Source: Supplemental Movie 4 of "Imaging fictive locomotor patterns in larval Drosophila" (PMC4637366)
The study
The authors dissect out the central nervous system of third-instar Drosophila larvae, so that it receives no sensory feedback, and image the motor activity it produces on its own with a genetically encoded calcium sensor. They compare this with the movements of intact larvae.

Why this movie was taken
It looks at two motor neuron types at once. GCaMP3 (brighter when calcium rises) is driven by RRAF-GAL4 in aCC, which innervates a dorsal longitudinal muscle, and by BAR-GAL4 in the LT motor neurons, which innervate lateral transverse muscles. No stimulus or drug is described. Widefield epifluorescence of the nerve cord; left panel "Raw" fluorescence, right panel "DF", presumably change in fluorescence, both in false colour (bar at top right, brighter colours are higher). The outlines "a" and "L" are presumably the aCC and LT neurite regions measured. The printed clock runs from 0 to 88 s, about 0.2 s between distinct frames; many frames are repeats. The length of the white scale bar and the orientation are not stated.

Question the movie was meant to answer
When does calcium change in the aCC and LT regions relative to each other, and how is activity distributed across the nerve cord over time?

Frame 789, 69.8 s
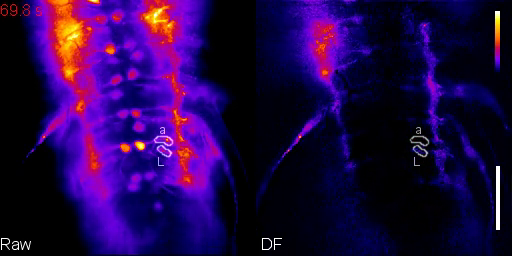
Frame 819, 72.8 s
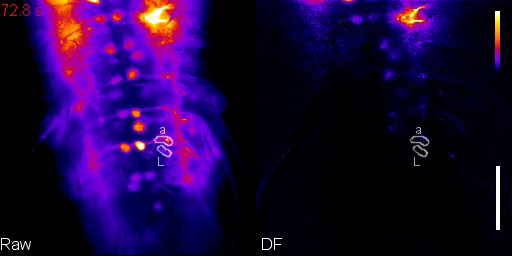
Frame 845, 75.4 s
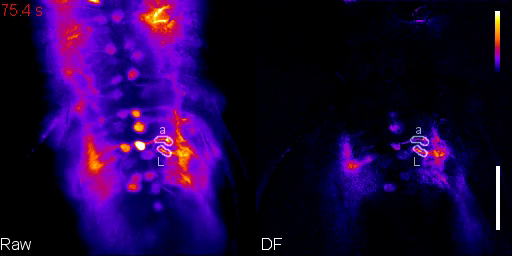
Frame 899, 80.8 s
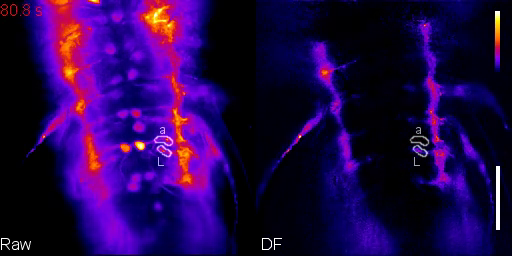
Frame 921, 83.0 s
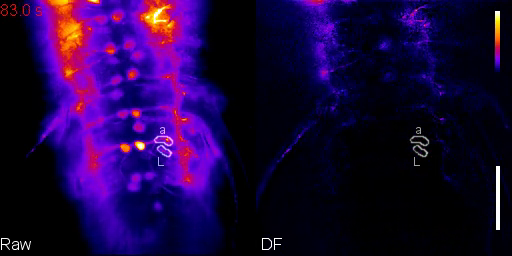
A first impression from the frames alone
Cord-wide near-synchronous lateral bursts that bypass aCC, each just after a backward wave. Seen: at about 68-71 s and 80-83 s continuous lateral neuropil and nerves on both sides light up within roughly half a second. "L" is weakly active while "a" and the midline aCC-like somata stay dark. This is the mirror image of the synchronous bouts, where aCC fires and lateral neuropil stays dark. Inference: a shared input to transverse-type or other labelled motor neurons may be released when a backward wave reaches the rear, for example as rebound from inhibition. In an intact larva this might be a whole-body transverse contraction or stiffening. "L" is only about a quarter of its wave level, so the band may include other BAR-GAL4 or RRAF-GAL4 neurons.

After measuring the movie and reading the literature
Nerve cord sides flash together after backward waves
In one isolated fly-larva nerve cord, after 2 of 2 backward activity waves and 0 of 2 forward waves, the side regions and nerves of several segments lit up almost at once on both sides, probably a form of the already known between-wave firing of side-muscle motor neurons.

Crawling larvae pass contraction waves along the body, and something must reset it between waves. This movie labels aCC (a longitudinal-muscle motor neuron) and LT neurons (side muscles) in a nerve cord without sensory feedback. The first reader proposed cord-wide lateral bursts that bypass aCC after backward waves.

What fails comes first. 'a' is not silent: its raw signal rises in 2 of 2 bursts, about as much as L in display units, and the authors' trace shows it too. DF hides it. Three of six sampled somata also rise. Scattered light or the next event might explain this, but a bypass is not shown. The band is not cord-wide either; it stops near y=190, where only the wave's fading tail is seen.

What holds is the burst. At about 68-71 and 79.4-83 s, lateral neuropil and nerves brighten on both sides. Neuropil regions peak within 0.8 and 0.6 s of one another, against 2.6-3.0 s in backward and 5.2-6.2 s in forward waves. L rises to 30% and 42% of its wave level. Bursts follow 2 of 2 backward and 0 of 2 forward waves, in one preparation. The image does not move.

The source paper's Fig. 5D appears to show the same recording, with a second LT peak after 2 of 2 backward waves and none after four forward waves; Fig. 5E shows it in a mean of five. Fig. 5E's forward average also has an earlier LT hump, with aCC. The text discusses neither the second peak nor its spread.

Movie S1 repeats part of this: the left nerve and left anterior band re-light after 5 of 5 backward waves, but the right side is marginal, mid segments are unresolved, and the driver does not identify LT. Its forward control failed. Movie S2 is confounded.

Best reading, by inference: side-muscle motor neurons firing together between waves. A 2023 study showed LT muscles doing this between forward waves, under A31c and A26f control. What is left as new is a modest extension: labelled motor neurons, no feedback, after backward waves. Rebound, a tail trigger and body stiffening are untested, and the burst may instead open the next motor event. Two-colour imaging over many waves, with A26f or A31c silenced, would decide.

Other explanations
(1) Mixed labelled motor neurons, including aCC or off-target cells, rather than mainly LT (about 30%). For: 'a' rises in 2 of 2, 3 of 6 somata rise, nerves lead. Against: L rises and falls within the burst; somata nearest the ROI barely change; scattered light could raise 'a'. 
(2) The opening of the next motor event rather than an after-effect of the backward wave (about 25%, compatible with LT identity). For: anterior activity and a further backward wave follow burst 1, left-sided activity follows burst 2. Against: similar lag of 4.8 and 5.4 s after the L wave peak. Two events cannot decide. 
(3) Rebound or release from inhibition at wave end: compatible, untested, no probability can be based on these data. 
(4) Adjacent-segment feedback (Ifb-Bwd) alone (about 10%): it predicts a delay travelling with the wave, whereas the burst is nearly simultaneous. 
(5) Artefact (under 3%): no shift, no repeats, visible in Raw, plotted by the authors. Focus change along z was not measured separately, but waves and burst differ in direction and nerves outside the cord rise too.

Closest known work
Nearest: PMC10409504 (eLife 2023; opened). Same: LT muscles co-contract synchronously across A2-A7 between waves; A31c and A26f interneurons show synchronous activity in isolated CNS. Differs: described for forward crawling; in the passages read, LT motor neurons are not imaged in isolated CNS and no post-backward-wave burst is described (a supplement compares A31c amplitude across states including backward waves). 
PMC6572865 (opened): feedback neurons excite transverse and inhibit longitudinal pathways, to the adjacent segment; not a multi-segment burst. 
PMC6994239 (opened): transverse muscles late in both directions; A26f is premotor to LT; no post-wave burst in passages read. 
PMC8134441 (opened): Canon neurons end activity in backward waves; travelling, not synchronous. 
PMC4637366 (source): plots one segment only. 
Left as new: the near-synchronous, bilateral, multi-segment form after 2 of 2 backward waves, recorded in labelled motor neurons without sensory feedback.

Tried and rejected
Phase correlation returned exactly zero everywhere and was not trusted; replaced by band-passed correlation with a known-shift control. Raw-intensity kymographs of S1-S3 were uninformative; DF kymographs used instead. The first S1 measure caught the falling wave, and its forward-wave version gave no valid control. The 'a' and L boxes of a check touched saturated outline pixels (12-19%); interior boxes used for the 'a' against L comparison, while the L percentages are still from a check (interior boxes give about 25-43% by my arithmetic). Colour inversion has a median residual of 9 grey levels. A strict aCC bypass, whole-cord spread and 'a quarter of wave level' were rejected. My earlier draft compared burst half-rises with wave peaks and misquoted the forward spread; corrected here.

